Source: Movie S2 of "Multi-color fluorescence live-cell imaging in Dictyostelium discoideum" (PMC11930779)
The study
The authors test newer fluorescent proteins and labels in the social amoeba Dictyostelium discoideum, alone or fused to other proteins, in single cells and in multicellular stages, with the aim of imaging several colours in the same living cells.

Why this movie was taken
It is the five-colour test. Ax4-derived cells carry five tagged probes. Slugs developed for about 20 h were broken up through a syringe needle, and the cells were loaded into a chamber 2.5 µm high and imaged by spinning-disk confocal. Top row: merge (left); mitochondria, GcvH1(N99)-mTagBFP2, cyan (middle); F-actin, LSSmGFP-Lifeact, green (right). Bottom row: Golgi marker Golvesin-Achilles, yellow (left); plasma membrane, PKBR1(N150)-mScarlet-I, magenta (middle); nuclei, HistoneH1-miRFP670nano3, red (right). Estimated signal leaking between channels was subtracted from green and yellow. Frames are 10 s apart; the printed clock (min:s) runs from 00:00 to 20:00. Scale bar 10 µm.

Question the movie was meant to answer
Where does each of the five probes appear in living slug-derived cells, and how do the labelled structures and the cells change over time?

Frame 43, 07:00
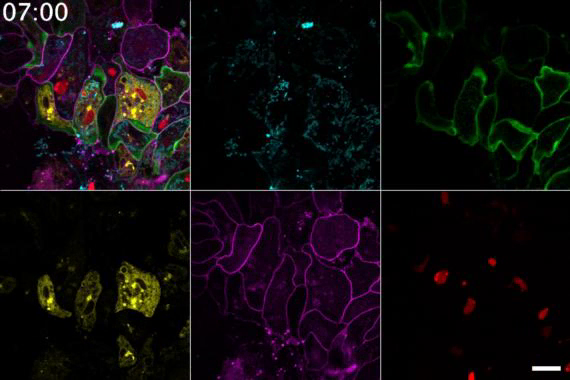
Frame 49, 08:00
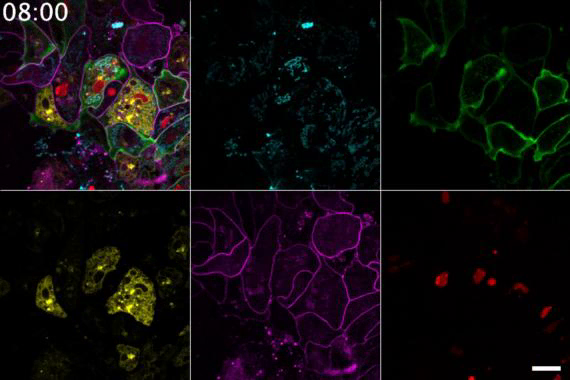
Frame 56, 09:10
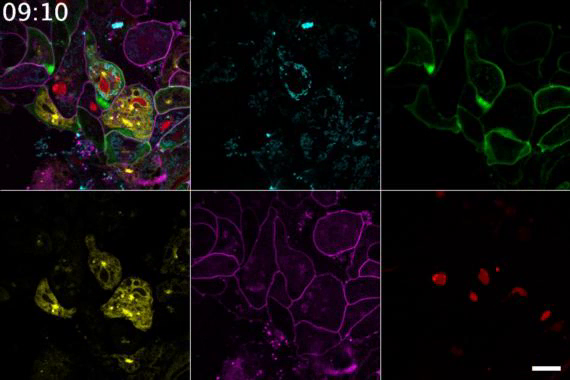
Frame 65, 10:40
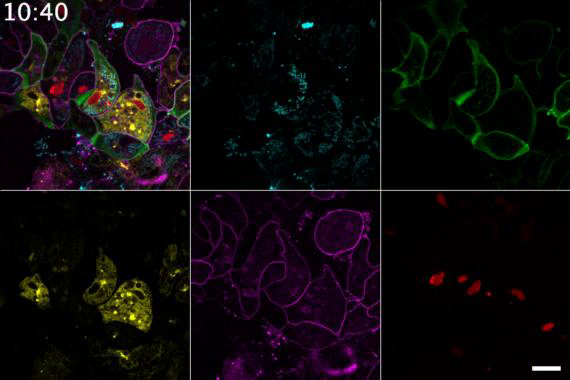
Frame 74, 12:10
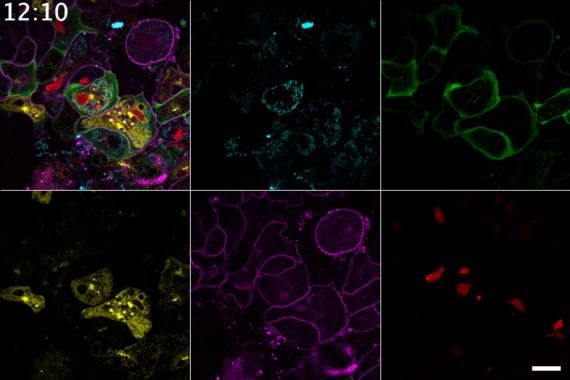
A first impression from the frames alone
The actin front circles the cell about twice, always in the same sense, with a period near 6 min. The notes describe separate steering events, but together they make a continuous rotation. The dense Lifeact cap faces up at about 07:00, right at 08:00, down at 09:10, left at 10:40 and up again by 13:00. It then faces right at 14:10, down at about 15:40, left at 17:10, up at 18:10–19:10 and right at 20:00. That is roughly two same-handed (clockwise in the image) turns, with no clear reversal at sampled times. The cell therefore behaves less like a crawler choosing directions and more like one holding a rotating actin wave. The cause is inferred: a self-sustained cortical actin wave trapped in a flat cell, a periodic chemoattractant wave (cAMP signalling in this organism has a period of minutes), or a front locked to an orbiting neighbour. One cell and two cycles cannot separate these or show a preferred handedness.

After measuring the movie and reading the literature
Amoeba's actin front circles behind an orbiting neighbour
In one pair of flattened slime-mould cells, the actin-rich front of one cell really does sweep around it about twice in one direction, but it does so pressed against a neighbouring cell that circles ahead of it, so it looks more like one cell following another than like an internal actin wave.

What cannot be settled comes first. This is one cell, one partner and one movie. Nothing was perturbed, no signal reporter is present, and the other two movies opened last two minutes. The cause of the rotation is therefore untested.

What is seen is clear. From 07:00 to 20:00 the dense Lifeact cap of the dim-Golvesin cell (A) turned 787 degrees clockwise, with no real reversal and a mean period of 6.0 min. The speed varied fourfold. A search with no starting guess agreed in 77-87% of frames; some of the misses come near 17:00-18:00, when A has a second broad front.

The first reader listed a front locked to an orbiting neighbour as one of three causes. The measurements favour it. A dark cell with a compact nucleus (B) turned 798 degrees round A and was always ahead of the cap. The cap's direction was locked to B (R = 0.96), not to two other neighbours (0.27, 0.12) or to A's interior axis (0.40). In 74 of 79 frames a single membrane lay between the cap and B's nucleus. A's interior turned only 0.75-0.86 of a turn, so the front slips round the cell rather than turning with it.

Several results weigh against a simple story. B's speed changes lead the cap's by about 20 s, but the two also have similar speeds at the same angle (r = 0.80), and the lagged correlation is weak in the second half when no reference point is shared (0.32-0.40). Following the same uneven path could give much of the lag. A also had weaker fronts away from B's tail in frames 1-20, and a third, dark-green cell touches the place where the dense cap first appears. B's own front cannot be seen, so A might push B. A random turner with several minutes of memory would also turn twice without reversing 7-27% of the time.

The best reading is contact following that has closed into an orbit. A free-running actin wave that pushes B remains possible, and a cAMP cue cannot be excluded because slug periods of 4-15 min include this one.

Fig. 10B of the source paper prints 70 s of this pair without comment; Figs 6 and 8 show stills only. The nearest paper opened describes TgrB1-dependent tail-following in single files. Fujimori 2019, the likely precedent, could not be read. What is left as new is one measured two-turn orbit in slug-derived cells.

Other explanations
(1) Self-sustained rotating cortical actin wave in A, with B pushed ahead: about 12%. For: no reversals, minutes-long period, cap slips relative to the interior, A makes fronts before this contact. Against: fourfold speed changes, R = 0.96 with B. The mixed lag does not exclude it. (2) Periodic or spiral cAMP: about 7%. For: slug cAMP periods of 4-15 min include 6 min; two outer neighbours also move clockwise (+92 deg, and about +105 deg before track loss). Against: does not explain locking to one neighbour. No reporter. (3) Solid rotation or passive vortex: about 4%. Cap 2.2 turns, interior 0.75-0.86, outer neighbours much less. (4) Chance persistent turning without a cue: not excluded by monotonicity alone; simulated probability 0.003, 0.07, 0.18, 0.27 for turning memories of 1, 3, 6, 10 min. It does not explain locking to B. (5) Engulfment of B: about 2%; A partly wraps B at frames 91-99 but B leaves intact. (6) Tracking artefact or bleed-through: rejected as the whole explanation; unprimed search follows the same track in 77-87% of frames.

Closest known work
Nearest opened: PMC7213982 (Hayakawa 2020, passages): contact following locomotion in non-chemotactic Dictyostelium KI cells, with tail-following single files, reduced in tgrB1 nulls, also described for wild-type streams. Same: front of one cell stays at another's rear. Differs: KI cells on agar; no F-actin front angle and no closed orbit round a cell in the passages read. What is left as new: one measured two-turn orbit in slug-derived cells. PMC6478855 (opened, passages): slug cAMP period 4-15 min and earlier reports of rotational cell movement in slugs. Fujimori 2019 (same chamber, contact-activated locomotion): NOT read, PMC6410881 not in the open collection; likely precedent. Title/abstract only: PMC9623536 (mound rotation); PMC2851664, PMC11079865, PMC8479871 (self-organised actin or PIP3 waves); PMC9943890 (rotating epithelial colonies).

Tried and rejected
Magenta watershed of cell A failed (areas 310-1312 px), hence hand-marked centres checked against the nucleus-based angle and the unprimed search. The automatic nucleus tracker in a check swapped A and B; those two values are discarded and B from a check is used. The yellow nucleus track stuck near frame 109, so its values are low quality. Lag as proof of causation: demoted after a check. 'No front on A before contact': rejected; weaker fronts existed at frames 1-20. 'Monotonic turning proves a cue': rejected by simulation. A whole-field count of caps at contacts versus free edges was not scored: the Lifeact maxima in a check could not be assigned reliably to one cell or to contact/free edge. Handedness preference: untestable with one pair and unknown image mirroring.

